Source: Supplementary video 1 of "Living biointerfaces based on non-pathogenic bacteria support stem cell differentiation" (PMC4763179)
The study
The authors engineer the non-pathogenic bacterium Lactococcus lactis to display a fragment of human fibronectin (FNIII7-10) on its cell wall, grow it as a biofilm on a surface, and test it as a living substrate for human bone-marrow mesenchymal stem cells (hMSCs). Biofilms of L. lactis without the fragment ("L. lactis-empty") are the comparison.

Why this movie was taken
It is one of two time-lapse movies recording hMSC behaviour after seeding on the different biofilms. The caption and frames do not say whether this one is the fibronectin-displaying or the empty strain; the order in the text hints at the fibronectin strain, but this is unsure. It appears to be transmitted-light imaging, probably phase contrast, of a single field, with no fluorescent marker described. General culture methods give medium with 1% or no serum plus tetracycline to slow the bacteria. Frame interval, total duration and scale are not given. A faint purple ring in the field is not explained.

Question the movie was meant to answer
How do hMSCs behave on this bacterial biofilm after seeding, in shape, attachment, movement and number, and when does any change occur?

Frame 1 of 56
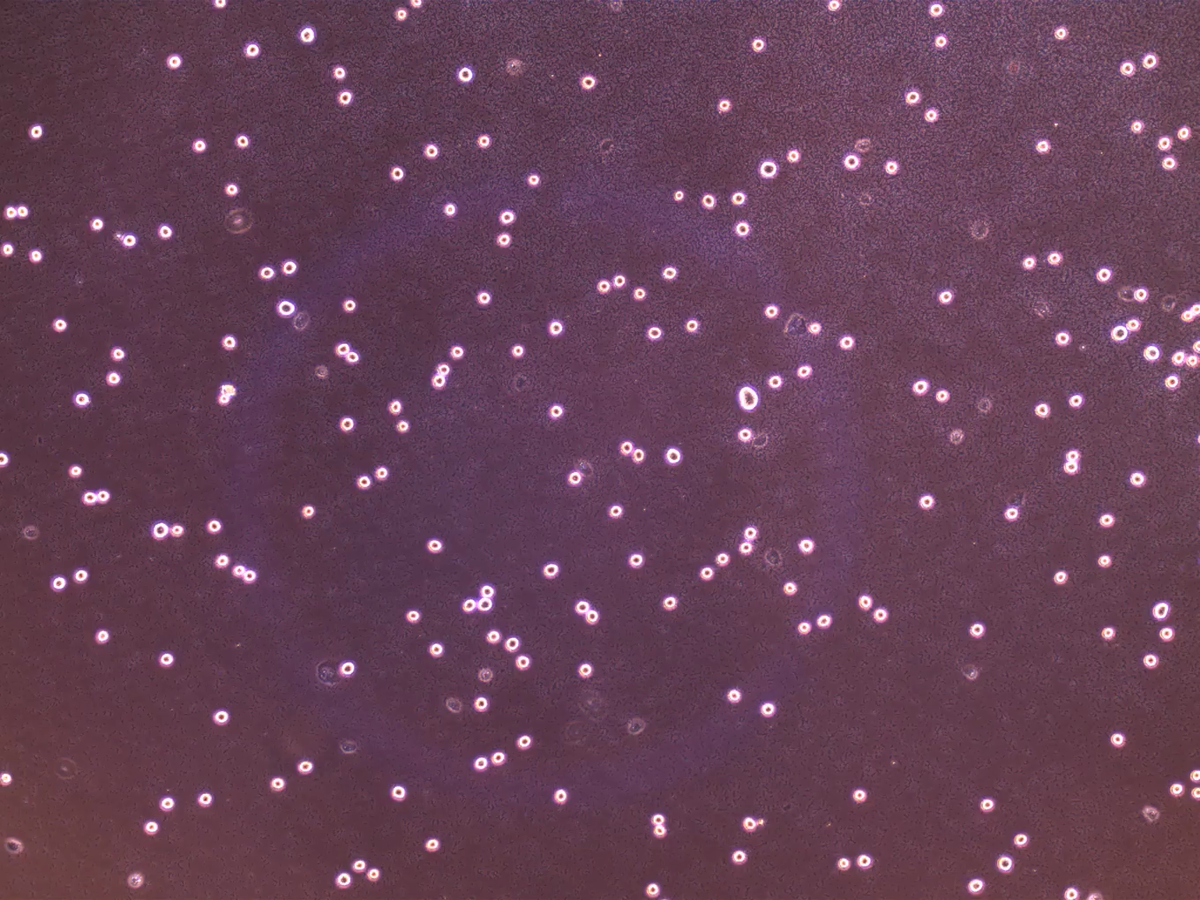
Human mesenchymal stem cells have been seeded onto a living mat of *Lactococcus lactis* and have not yet gripped it. Almost all of the well over one hundred cells are still rounded, tall enough to refract light into bright halos, with no lamellipodia or elongated bodies. Most sit singly or in pairs and small clusters, as expected when suspended cells settle before migrating. A minority are dim, thin-rimmed discs with granular contents; these are probably dead or leaky cells that have lost refractile cytoplasm, though a few could be early flattening cells. The bacteria are too small to resolve singly here, and the fine grain between cells is probably their biofilm.

hMSCs are anchorage-dependent: elsewhere, integrins, notably α5β1, bind the RGD site in fibronectin's tenth type III repeat, helped by the synergy site in the ninth. Bound integrins cluster, recruit talin and vinculin, and couple to actin, so the cell flattens, pulls and crawls. The FNIII7-10 fragment carries both sites, so bacteria displaying it should offer a foothold that empty bacteria lack. Which strain lies here is not stated. The test is whether these cells spread, move and persist, or stay round, with serum-poor medium probably limiting adhesive proteins from other sources.

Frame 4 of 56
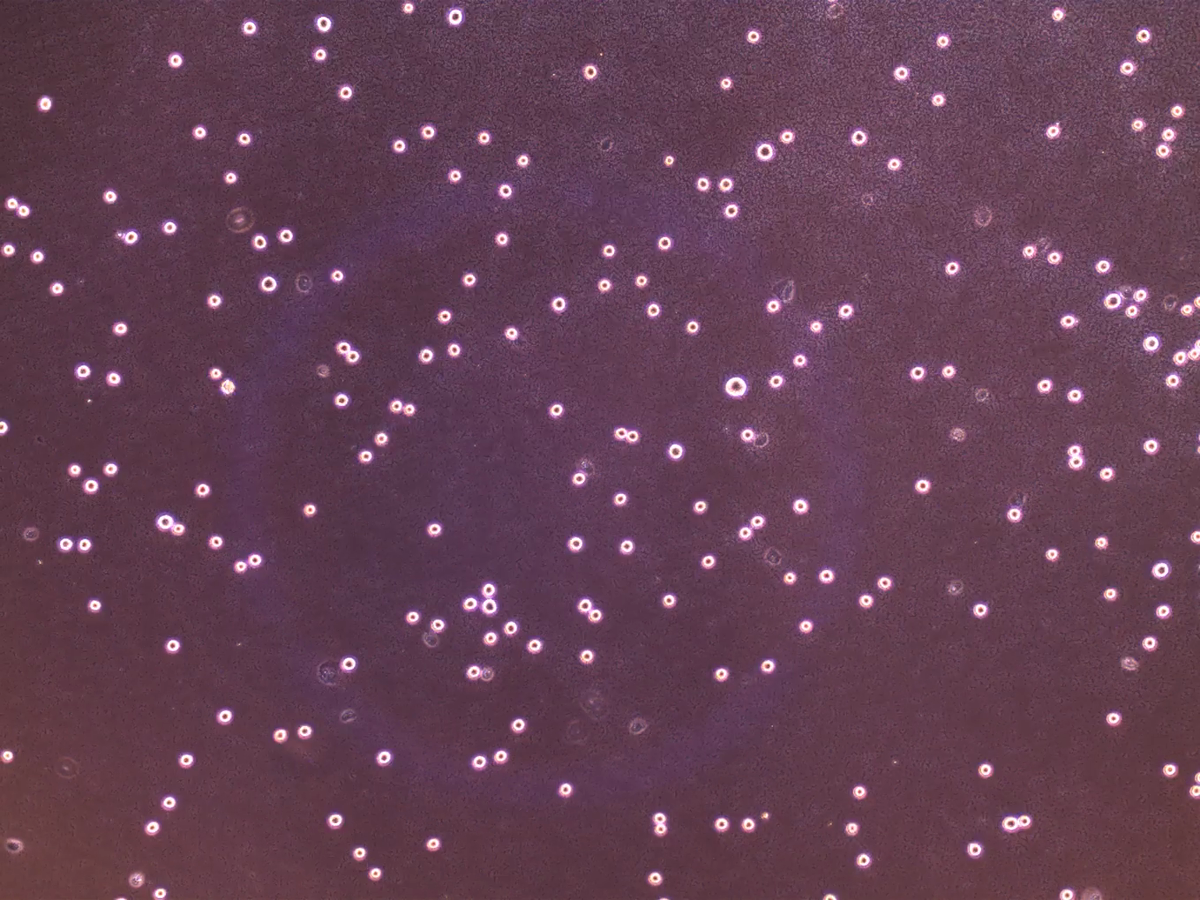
The stem cells are still round and have not spread, but many have shifted across the biofilm by one to a few cell diameters. They remain refractile, with no visible lamellipodia, tails or polarity, so actin-driven crawling is unlikely. Many displacements share a direction, though their size varies, which fits passive rolling in medium currents or with settling. Several cells and pairs have barely moved and are probably tethered by a few weak bonds or caught in bacterial matrix, without enough integrin clustering to flatten them. Some neighbours have separated while others have come into contact, so those groups look like loose encounters rather than firm cell-cell adhesions.

Most dim discs have kept their place while bright cells moved past. They probably lie flat against the mat, but have not visibly widened, which gives no support to early spreading and leaves dead or leaky cells more likely. At least one has shifted and changed outline. Cell number is roughly unchanged, with no obvious wave of detachment or death.

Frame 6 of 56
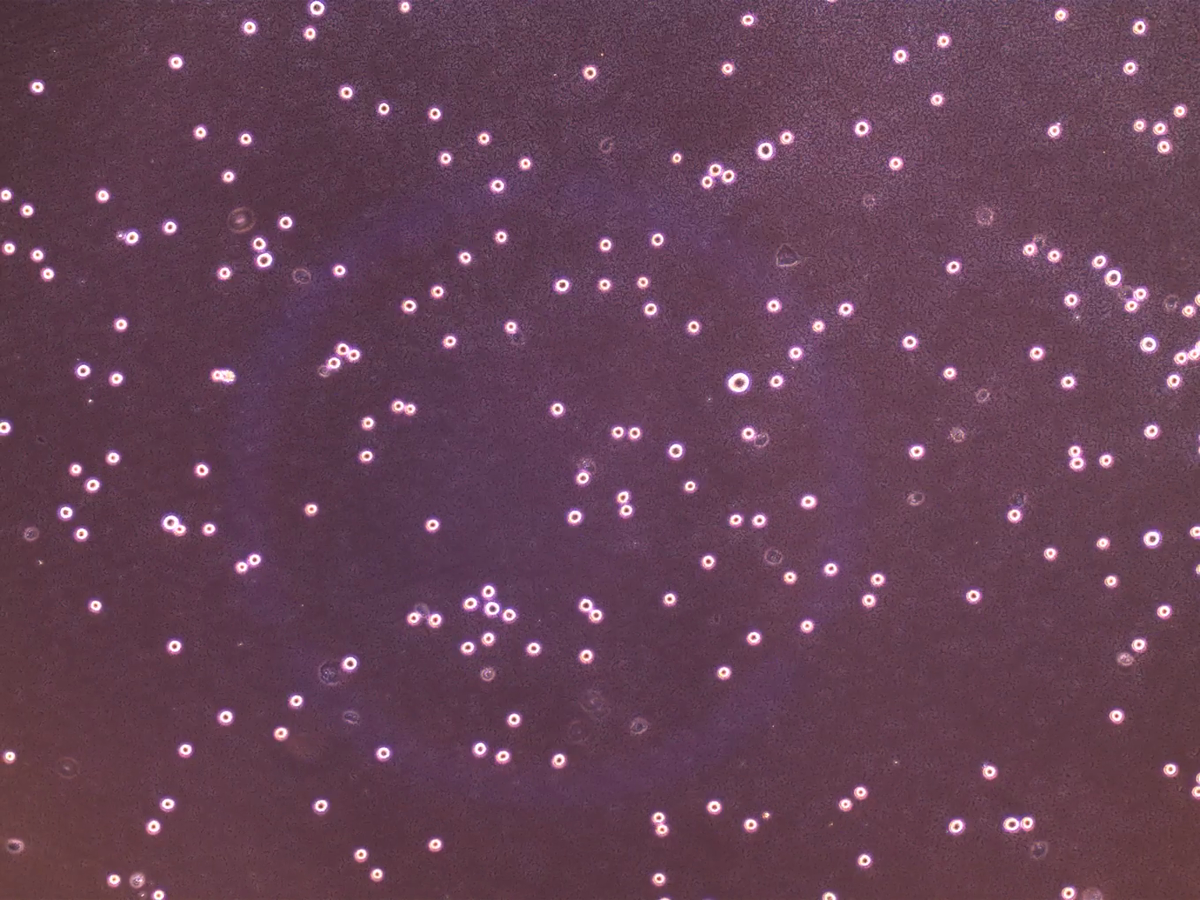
The stem cells are being caught by the biofilm without yet spreading on it. Only about a fifth still shift by more than a cell diameter, against about half in the previous interval, and most of the rest move by less than half a diameter. The remaining movers share one direction, so a current rolling weakly held cells past better-held ones would explain them; crawling without polarity or tails is unlikely. None has visibly flattened, lost its bright halo or put out a lamellipodium, so holding in place does not yet mean spreading and probably reflects a few bonds or snagging in bacterial matrix.

Contacts are still being made and lost: a drifting cell has joined a stationary pair, while at least one other pair has come apart. One granular, irregular cell now touches its neighbour and is probably damaged.

Several dim discs have also drifted or changed outline, so the earlier idea that they lie flat does not hold for all; some are probably loose, deformable remnants of dead cells.

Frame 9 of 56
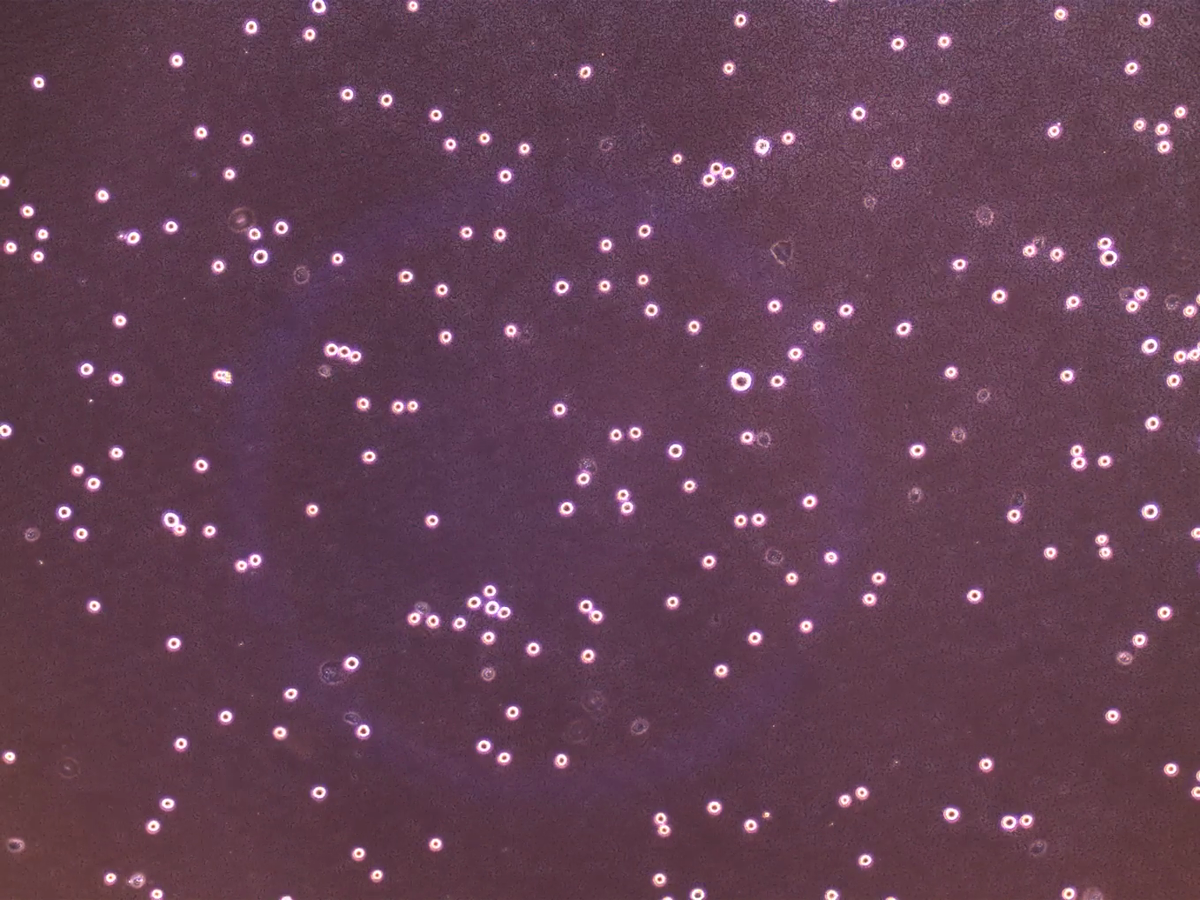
The stem cells are now nearly all held, yet still have not engaged the biofilm enough to spread: essentially all living-looking cells keep their round, refractile bodies, with no protrusions or tails. Only about one in twenty still travels more than a diameter, again mostly in a shared direction, which favours passive drift over crawling. One string of four neighbours beside the largest cell has barely shifted. The few movers still cover about two diameters, so the current has probably not died away; cells being caught one after another explains the stillness better, though so few movers make this tentative.

Drifting cells mainly rearrange contacts. One has caught up with a neighbour to form a pair, and a trio has realigned from a cluster into a row. Such easy shifting implies little adhesive tension between cells or with the mat.

One larger cell has changed from a smooth ring to a lobed, granular outline. It may be blebbing, an early sign of distress or death, though blebs also occur in viable, poorly attached cells. Cell number is roughly unchanged.

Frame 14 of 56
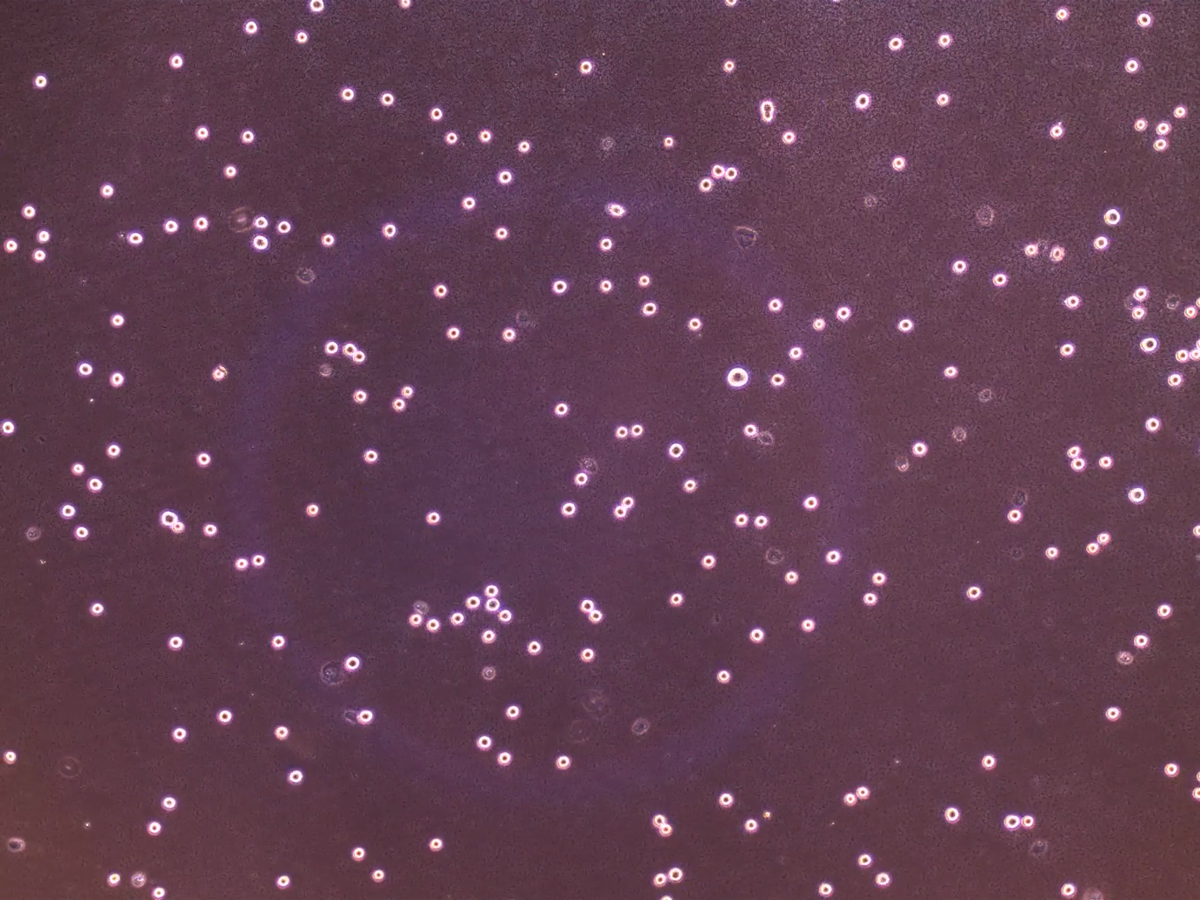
The stem cells are now weakly anchored rather than spread, with about 95 in 100 staying within a cell diameter from one image to the next. The few movers, including a dim remnant, still share a broad direction. Cells that have stopped almost never start again, so lasting capture fits better than bonds that repeatedly catch and release. The bonds may be integrin-ligand contacts or nonspecific sticking to bacterial matrix; without flattening, the frames cannot tell these apart.

Cell contacts are hinge-like. Several pairs pivot without separating, while a row of three has opened a gap.

The lobed cell seen earlier has become teardrop-shaped, then elongated with two lobes, and a second drifting cell turns oval late in the interval. The first is probably cortical blebbing, with actomyosin pressure pushing out weakly supported membrane. Early polarisation is possible, but neither cell has a thin lamella or has lost its bright halo. The granular, irregular cell has shrunk, strengthening the case for damage.

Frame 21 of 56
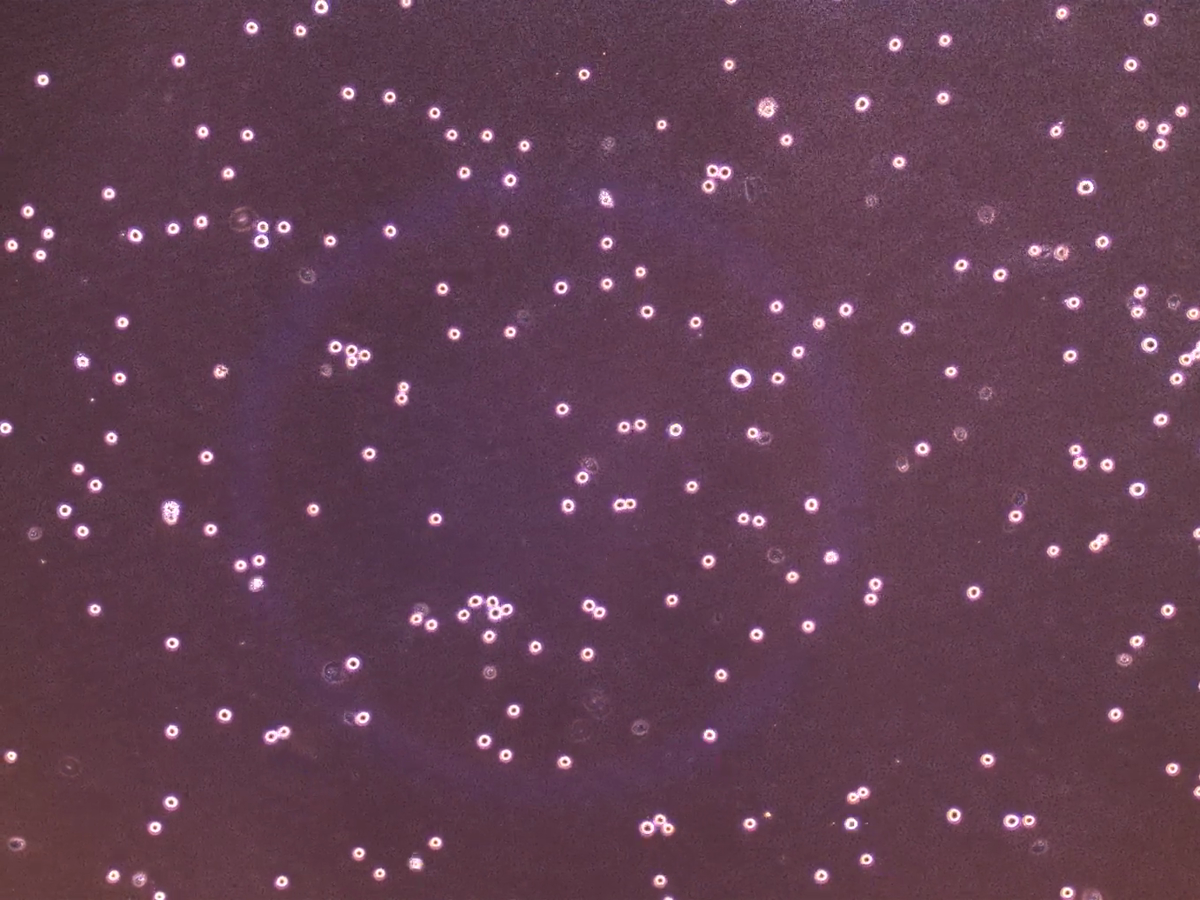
A minority of stem cells are now changing shape, and the change looks more like surface blebbing than spreading. The elongated, two-lobed cell rounds up abruptly early in the interval into a wider body with a rough, granular rim. The oval cell becomes small and knobbly, and several others, including a former pair of neighbours now forming one lumpy mass, have bright, irregular outlines. The cortex is probably tearing from the membrane under actomyosin pressure. This weakens the idea that the two-lobed cell was polarising. Apoptosis from lack of anchorage is possible, as is acid or nutrient stress from the bacteria, but blebs alone do not prove death.

Most cells remain smooth, round and nearly stationary. A few still move in a shared direction, and these are building contacts: one jumps to a neighbour, the pair then pivots, and another drifts in to make a trio a foursome. Holding is therefore common, but spreading is still absent.

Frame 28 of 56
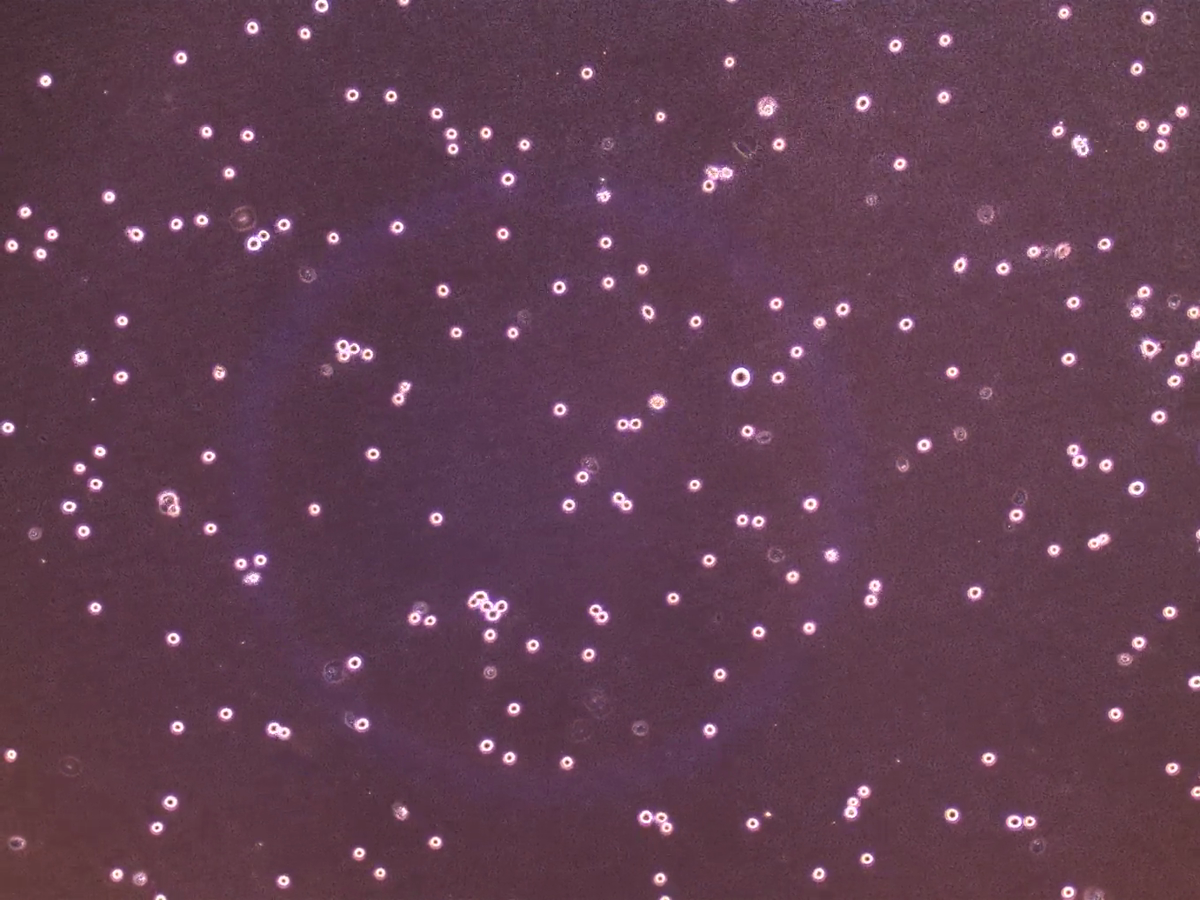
Blebbing is now leading to probable death in some stem cells, while one cell makes the first convincing attempt to attach. That cell, near the cluster at the field's edge, is round at frame 21, carries a small spike by 23 and is three-cornered by 28, with fine projections at its corners. Smooth corners with processes differ from the bulges of dying neighbours and suggest actin-driven extension held by a few adhesions. Another round cell near the largest one puts out a single small projection at frame 23, then becomes merely oval.

Elsewhere, one drifting cell stays smooth at first, turns knobbly, then becomes a granular disc with a weakened halo. A larger cell grows lobed and breaks its outline into a cluster of bright bulges, and two cells of a trio roughen, one losing much of its refractility. Bulging followed by fading strengthens the case for death over harmless blebbing. Caspase-driven actomyosin contraction followed by membrane leakage would explain it, and could also have produced some of the dim discs.

The changes are scattered and unsynchronised, and most cells stay smooth, round and held, so each probably reaches its own survival threshold. Lost integrin signalling (anoikis) is plausible, as are bacterial acid, nutrient depletion or earlier handling damage.

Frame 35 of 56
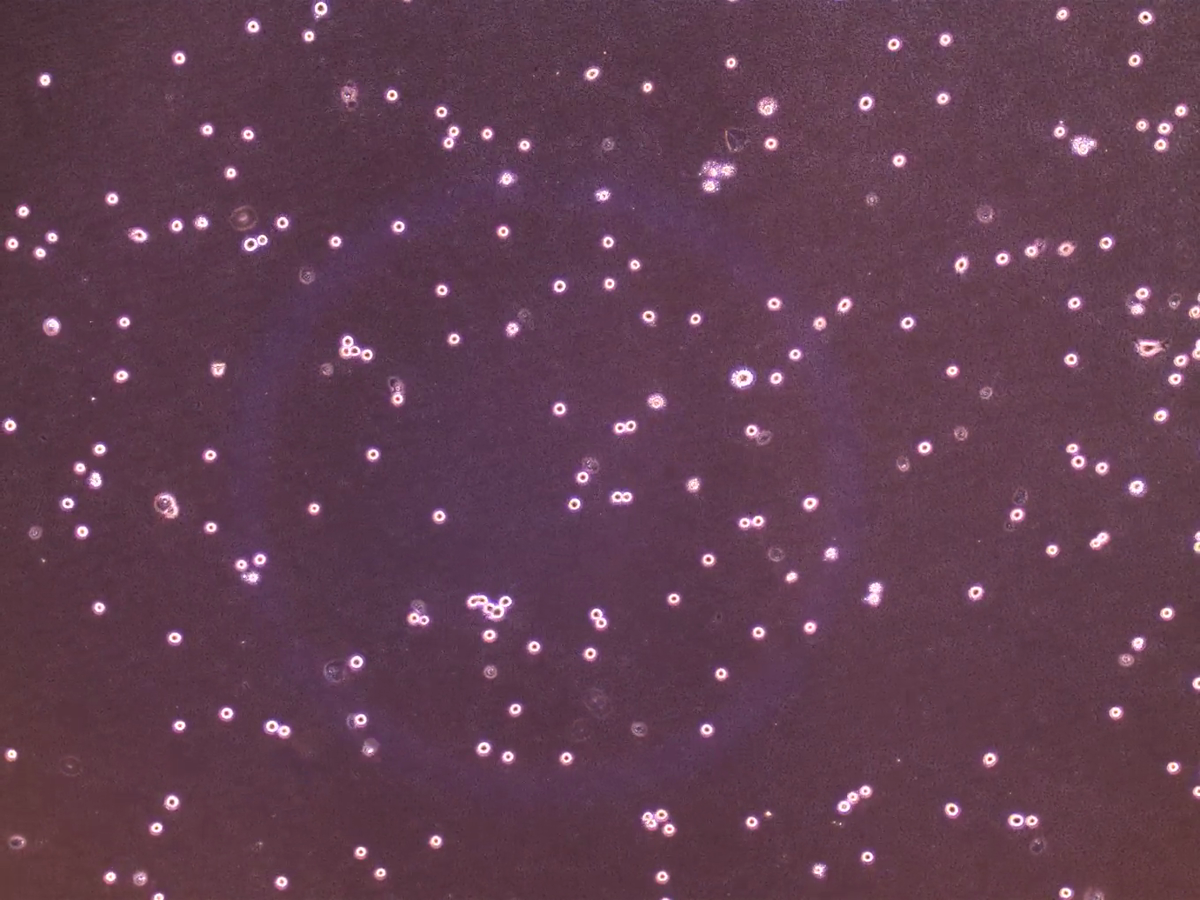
One stem cell is now attaching and extending while blebbing and probable death spread to others. The three-cornered cell near the cluster at the field's edge puts out thin, phase-dark processes from its corners, then draws out to about two round-cell diameters by frame 35. Such thin processes, absent from the knobbly cells, fit actin-rich extensions gripping the mat better than dying distortion. Two other cells turn oval or tapered, one with a small dark projection at one end, so they are weaker candidates.

Death still proceeds one by one while most neighbours stay round, refractile and in place. In one pair, the upper cell loses its refractility and becomes a granular disc, while its partner stays bright; a smooth single cell does the same later. This suggests cell-by-cell failure rather than sudden poisoning of the whole field. The trio that had begun to roughen is now a lumpy mass, and the largest cell, long smooth, develops a scalloped rim late in the interval.

Blebbing does not always end in immediate fading: one knobbly cell first becomes a swollen, smoother disc, then drifts away. Its blebs may have fused or retracted as the cortex failed, though recovery is not excluded.

